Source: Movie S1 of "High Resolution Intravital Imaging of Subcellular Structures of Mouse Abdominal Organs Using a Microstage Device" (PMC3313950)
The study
The authors image organs inside living, anaesthetised mice with a laser scanning microscope and a thin stick-type water-immersion objective (27×, 0.67 NA). Breathing and heartbeat move these organs, so they built a "microstage", a small metal support on which part of the organ is placed and raised slightly above the body, and they test it.

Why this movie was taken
It compares pancreas of GFP–LC3 transgenic mice filmed without (top row) and with (bottom row) the microstage, using the same acquisition settings. Left, green: pancreatic acinar cells expressing GFP–LC3, which labels autophagic membranes as dots. Right, red: vasculature in the same field, labelled with intravenous AngioSense 750 IVM. Single z-plane, scanned continuously at 0.9 Hz for about 6 s; no image alignment or selection of planes, only brightness and contrast corrected. No clock is printed, and how file frames map onto scans is unsure. Scale bars 20 µm.

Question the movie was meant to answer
How do tissue position, cell shape and vessel shape behave over time in each row, and do the two rows differ?

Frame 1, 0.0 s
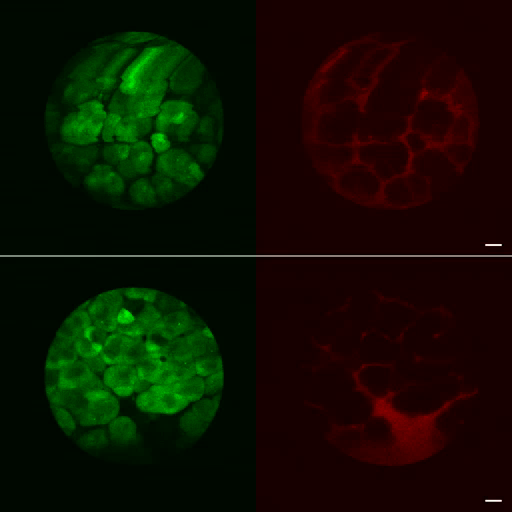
The exocrine pancreas is built of acini, clusters of enzyme-secreting cells that empty into ducts and are wrapped by a capillary network. Soluble GFP–LC3 fills the acinar cytoplasm and gathers into dots when LC3 is lipidated onto autophagic membranes; AngioSense marks the plasma in the vessels. The pancreas is soft and loosely tethered near the diaphragm, stomach and gut, so breathing and heartbeat can displace it. The movie tests whether supporting it on the microstage isolates it from that motion.

Without the support, the tissue was evidently moving during this scan. Some acini are drawn into parallel oblique streaks, others have stepped edges, and a sharp break crosses the field. The capillaries show the same stretching and break, so the whole tissue shifted while successive lines were recorded; acini did not truly elongate. One scan lasts about a second, long enough for a breath, while the fine serrations may reflect heartbeat.

On the microstage, acini keep smooth, rounded outlines. Many have a darker core, the larger ones 15 µm or more across. That is broad for one nucleus, so these are probably apical cytoplasm packed with zymogen granules, which gather at the apical side (PMC10716180); some smaller dark spots could be nuclei. A few small GFP–LC3 dots are visible. Thin capillaries run toward a broad AngioSense-filled area, probably a larger vessel, although leaked plasma cannot be excluded. One frame cannot yet show how steady this tissue is.

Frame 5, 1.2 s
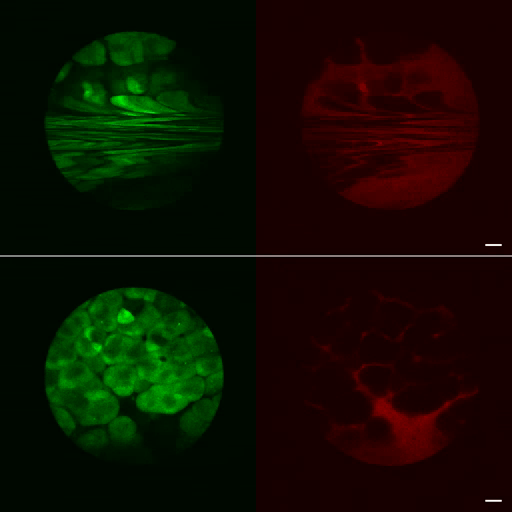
The unsupported pancreas made a much larger excursion in this scan, probably driven by a breath. Acini recorded first keep fairly compact outlines, and some of them were not caught in the last scan, when those lines were recorded from displaced tissue. Below them the bright acinus that was an oblique streak before is now bent sideways, the next acini are smeared into nearly horizontal streaks, and after those come only slanted fragments. AngioSense-filled vessels and spaces are sheared in the same band, so the whole tissue moved. If the scan runs downward, a relatively quiet phase gave way to a fast sideways burst lasting about 0.2 s, then slowed, as a brief inspiration would do.

Broad AngioSense-filled areas with few acini are now in the plane in two places: beside the compact acini, where the edges are sharp and the tissue nearly still, and among the displaced tissue at the end of the scan. The first lies in a region the last scan did not record at rest, so it need not be new; the second was probably carried in by the sweep. Neither requires sudden leakage, but whether they are vessel lumen or plasma that leaked earlier remains open.

On the microstage, the same acini, their darker cores and the capillary branches stay in register. Small changes in faint dots and thin capillaries are too slight to indicate autophagosome formation or altered perfusion.

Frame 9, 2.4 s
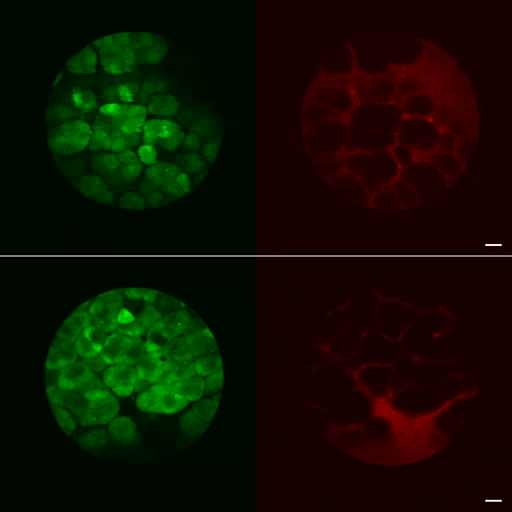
The unsupported pancreas has settled into a quiet phase, probably the pause between breaths. The acini seen at the top of the last scan are back, displaced by roughly 10–15 µm, and those that were streaked now appear as compact, rounded clusters. Their quick recovery confirms that the cells were carried with the organ, not deformed. Acini outlined by capillaries have replaced the broad AngioSense-filled area caught at the end of the last scan, so that one had been swept in. The broad area beside the upper acini is still there with sharp edges: it is a standing feature of this place, and its presence leaves open whether it is a vessel lumen or plasma that leaked earlier.

Rest is incomplete: acinar edges remain serrated. The larger steps come at a fairly regular spacing, about every 0.13 s if one scan fills the frame height, or 7–8 per second. That is in the range of a mouse heart, so the pulse is a good candidate, although equipment vibration cannot be excluded and the finest steps remain unexplained.

On the microstage, acini, their darker cores and capillary branches hold their positions and shapes. Although the two rows are separate recordings, this continued stability fits the support largely uncoupling the tissue from breathing.

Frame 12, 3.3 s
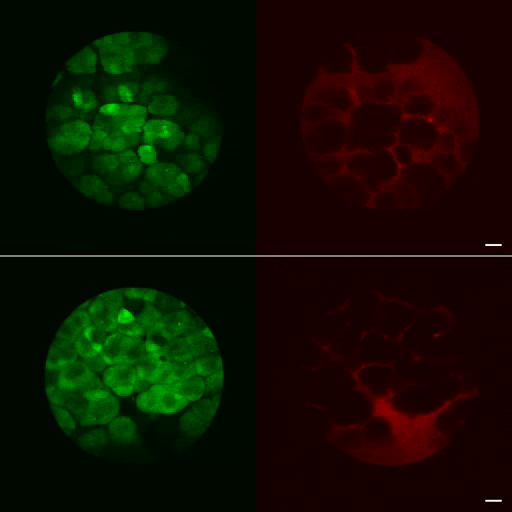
Neither pancreas shows a new physiological event over this interval, and the most likely reason is that both rows still show the same scan rather than tissue held still for a further second. In the unsupported organ, even the fine serrations along the acinar edges and the steps in the capillaries recur unchanged. A tremor caught on a fresh scan would almost certainly have cut those edges differently, and one scan takes about 1.1 s, longer than this interval.

The unchanged acini and vessels therefore do not show that the pause between breaths lasted longer, nor do they add a new test of the microstage. The steady GFP–LC3 dots and AngioSense-filled vessels on the support likewise say nothing new about autophagy or blood flow; in other cells, autophagosomes take minutes to form. The contrast between the rows still rests on the earlier scans, in which the unsupported tissue was displaced and came back while the supported acini stayed in register.

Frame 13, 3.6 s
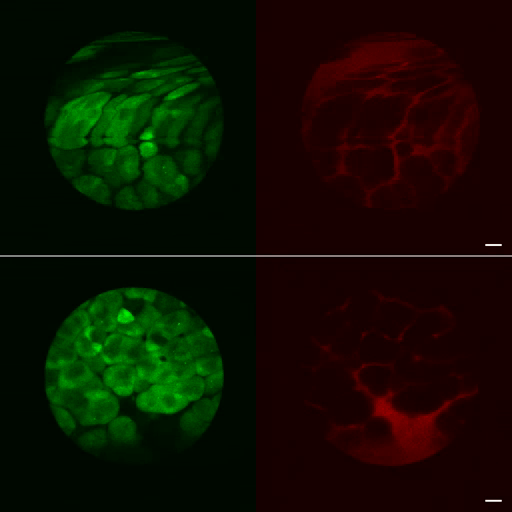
The unsupported pancreas is carried off by another excursion, probably the next breath, and again returns almost to its resting place. If the scan runs downward, the organ was sliding fastest at the start, when acini were drawn into nearly horizontal streaks. It then slowed, so those recorded next lean obliquely, and came to rest. The lowest acini, including the one with GFP–LC3 dots and its bright round neighbour, lie within several micrometres of where they were. That bright cell seems to appear twice across a narrow break, and the capillaries are disrupted at the same level, so the tissue probably jerked or rebounded there and was scanned twice. The broad AngioSense-filled area that bordered the upper acini at 2.4 s now shows only as a displaced sheet in the fast-moving part. It travels with the organ, as either a vessel or a pool between lobules would, so this does not decide between them.

Acinar edges are smoother through the leaning acini, but the small jerks have not stopped: besides the break, a weaker step cuts the lower acini about 0.15 s later. That interval is close to the spacing seen at rest and still compatible with the heartbeat.

On the microstage, acini, dots and vessels stay in register. Slight flicker in the capillary signal suggests a fresh scan, making this a real further test of stability.

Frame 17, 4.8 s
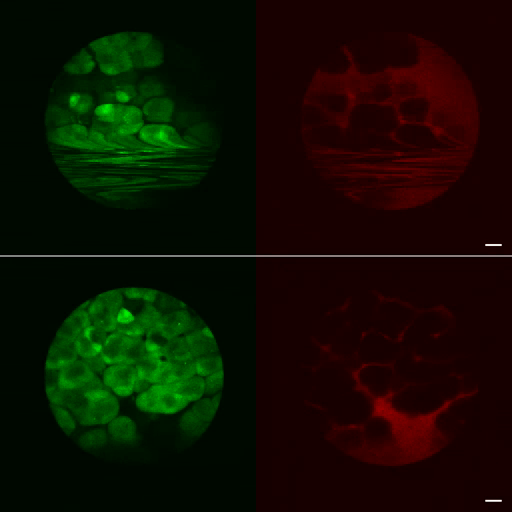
The unsupported pancreas is thrown into another fast sideways excursion, probably the next breath. If the scan runs downward, it was nearly still for about half the scan, with acini recorded as compact, rounded clusters. It then accelerated: the next acini curve over at their lower ends, and those below are drawn into almost horizontal streaks. The last fragments curve more openly, suggesting slowing or reversal.

The quiet acini are the ones that lay here during the pause at 2.4 s, now about 5–8 µm from that position; the 3.6 s scan missed them because its first lines were recorded in mid-sweep. The organ therefore comes back to nearly the same place and depth after each excursion. The broad AngioSense-filled area again borders the same acini with sharp edges, so it is not merely smearing. It follows the contours of the acini, which perhaps favours tracer pooled between or beside lobules over one vessel lumen, without proving it.

On the microstage, acini, dots and vessels remain in register.

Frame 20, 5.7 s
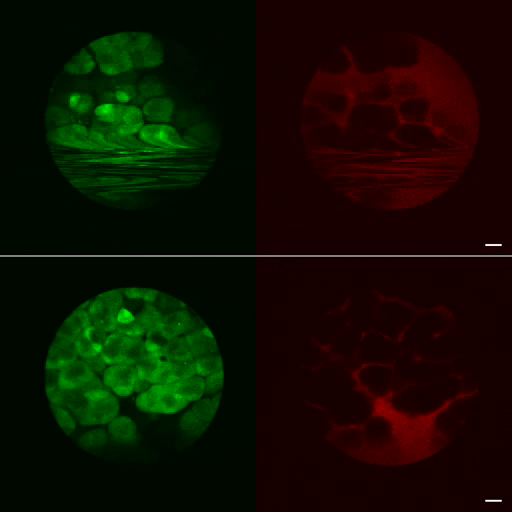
Neither pancreas shows a new event here: the sheared acini and AngioSense-filled spaces of the unsupported organ recur streak for streak, so this is almost certainly the same scan held on display. A fresh pass over moving tissue would not reproduce those distortions, so the repeat tells us nothing about how the excursion ended, nor does it add a test of the microstage.

Across the five distinct scans I can recognise, the unsupported pancreas was caught in a large movement in four and was relatively quiet in one. The place in each scan where movement starts gives a tentative rhythm. If scans run downward and follow one another without gaps, one sweep began early in the second scan, one around the start of the fourth and one midway through the fifth, about 1.7 s apart, or roughly 35 per minute. That suits slow breathing under anaesthesia, although without a respiratory trace the link remains probable. On the microstage, acini, capillaries and the broad AngioSense-filled area stayed in register throughout, with no visible change in shape. The support therefore probably spared the tissue most of the body's motion, while this brief record cannot reveal autophagosome turnover or lasting perfusion changes.

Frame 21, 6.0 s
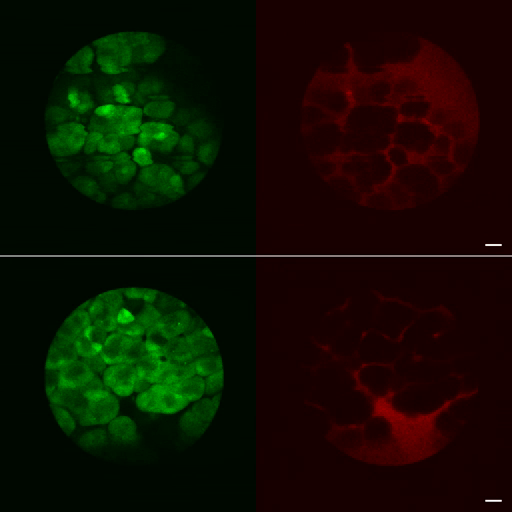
The unsupported pancreas has come back from the large excursion to almost the same pause position, again probably between breaths. The upper acini and bright GFP–LC3 cells lie within a few micrometres of where they were, and acini that were curving into streaks are compact again, so these cells too were carried, not stretched. AngioSense outlines them once more, and the broad tracer-filled area borders the same acini, consistent with a persistent space and not a new leak.

The pause is not still. Acinar edges are serrated again, and short horizontal streaks, flattened acinar tops and a break in the lower capillaries mark brief jerks. These come at nearly even intervals, about every 0.13 s, and shift the tissue by only a few micrometres. The regularity and rate favour the heartbeat over irregular tremor, but no cardiac trace was recorded and equipment vibration remains possible.

On the microstage, acini, their darker cores and vessels stay in register, with only faint flicker. My tally becomes six distinct scans: large movement in four of the unsupported ones and residual jitter in the other two, against no visible displacement with support.

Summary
The exocrine pancreas is soft acini in a capillary mesh, so body motion carries secretory cells and vessels together. Without support, the tissue swept sideways, probably with each breath: acini and AngioSense-filled vessels were sheared at 0.0, 1.2, 3.6 and 4.8 s. At 2.4 and 6.0 s the acini were compact again, though evenly spaced small jerks still cut their edges, probably the heartbeat. The repeats at 3.3 and 5.7 s were held scans.

The organ settled about 10–15 µm away after the sweep at 1.2 s, then returned to within several micrometres of that place after the later ones. The broad AngioSense-filled area beside the upper acini was present in every quiet view of that region, so it is a standing space and not a leak that began during the movie.

On the microstage, acini, their darker cores (probably granule-packed apical cytoplasm), GFP–LC3 dots and vessels stayed in register throughout. Six seconds is too short to judge autophagosome turnover.

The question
The movie answers clearly that the rows differ. Unsupported acini moved by tens of micrometres, at least 40–50 µm in the matched parts of the sweeps, and appeared streaked, bent or cut, with vessels distorted at the same levels; 0.0, 3.6 and 4.8 s show this. The recovered shapes at 2.4 and 6.0 s show displacement during scanning, not lasting deformation of cells. On the microstage, position, acinar shape and vessel shape showed no visible change in any scan, with overall shifts well under 1 µm. It answers the cause only partly: breathing is likely, but no respiratory or cardiac trace was recorded, depth motion cannot be separated from sideways motion in one plane, and each condition is represented by a single recording.

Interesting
1. The motion has two rhythms. If scans run downward and consecutively, which the resting positions before and after the sweeps favour, sweeps come roughly every 1.7 s, about 35 per minute. That is slow breathing, somewhat below the 43–51 per minute reported in mice under deep isoflurane (PMC10769950). Smaller jerks of a few micrometres come about every 0.13 s, 7–8 per second, as a mouse heart could produce. Moderate confidence for both; the exact rates depend on scan timing. Test with a respiratory trace, ECG and fast line scans, and a fixed sample to rule out vibration.

2. AngioSense fills broad areas that follow acinar contours in both preparations, without visible red-cell shadows at this resolution. This could be a large vein, or plasma leaked between lobules after handling. In the same paper's close-up movie of starved pancreas, similar broad areas surround acini while narrow vessels carry fine stripes that are probably passing red cells. Low-to-moderate confidence in leakage. Test with z-stacks, an endothelial label, labelled red cells and imaging from the moment of injection.

3. A few cells carry much brighter, diffuse GFP–LC3 than their neighbours. Uneven transgene expression, different autophagic state or another cell type could explain this. The difference is clear, its meaning uncertain. Test with cell-type markers, GFP and p62 staining, and lysosomal inhibition.

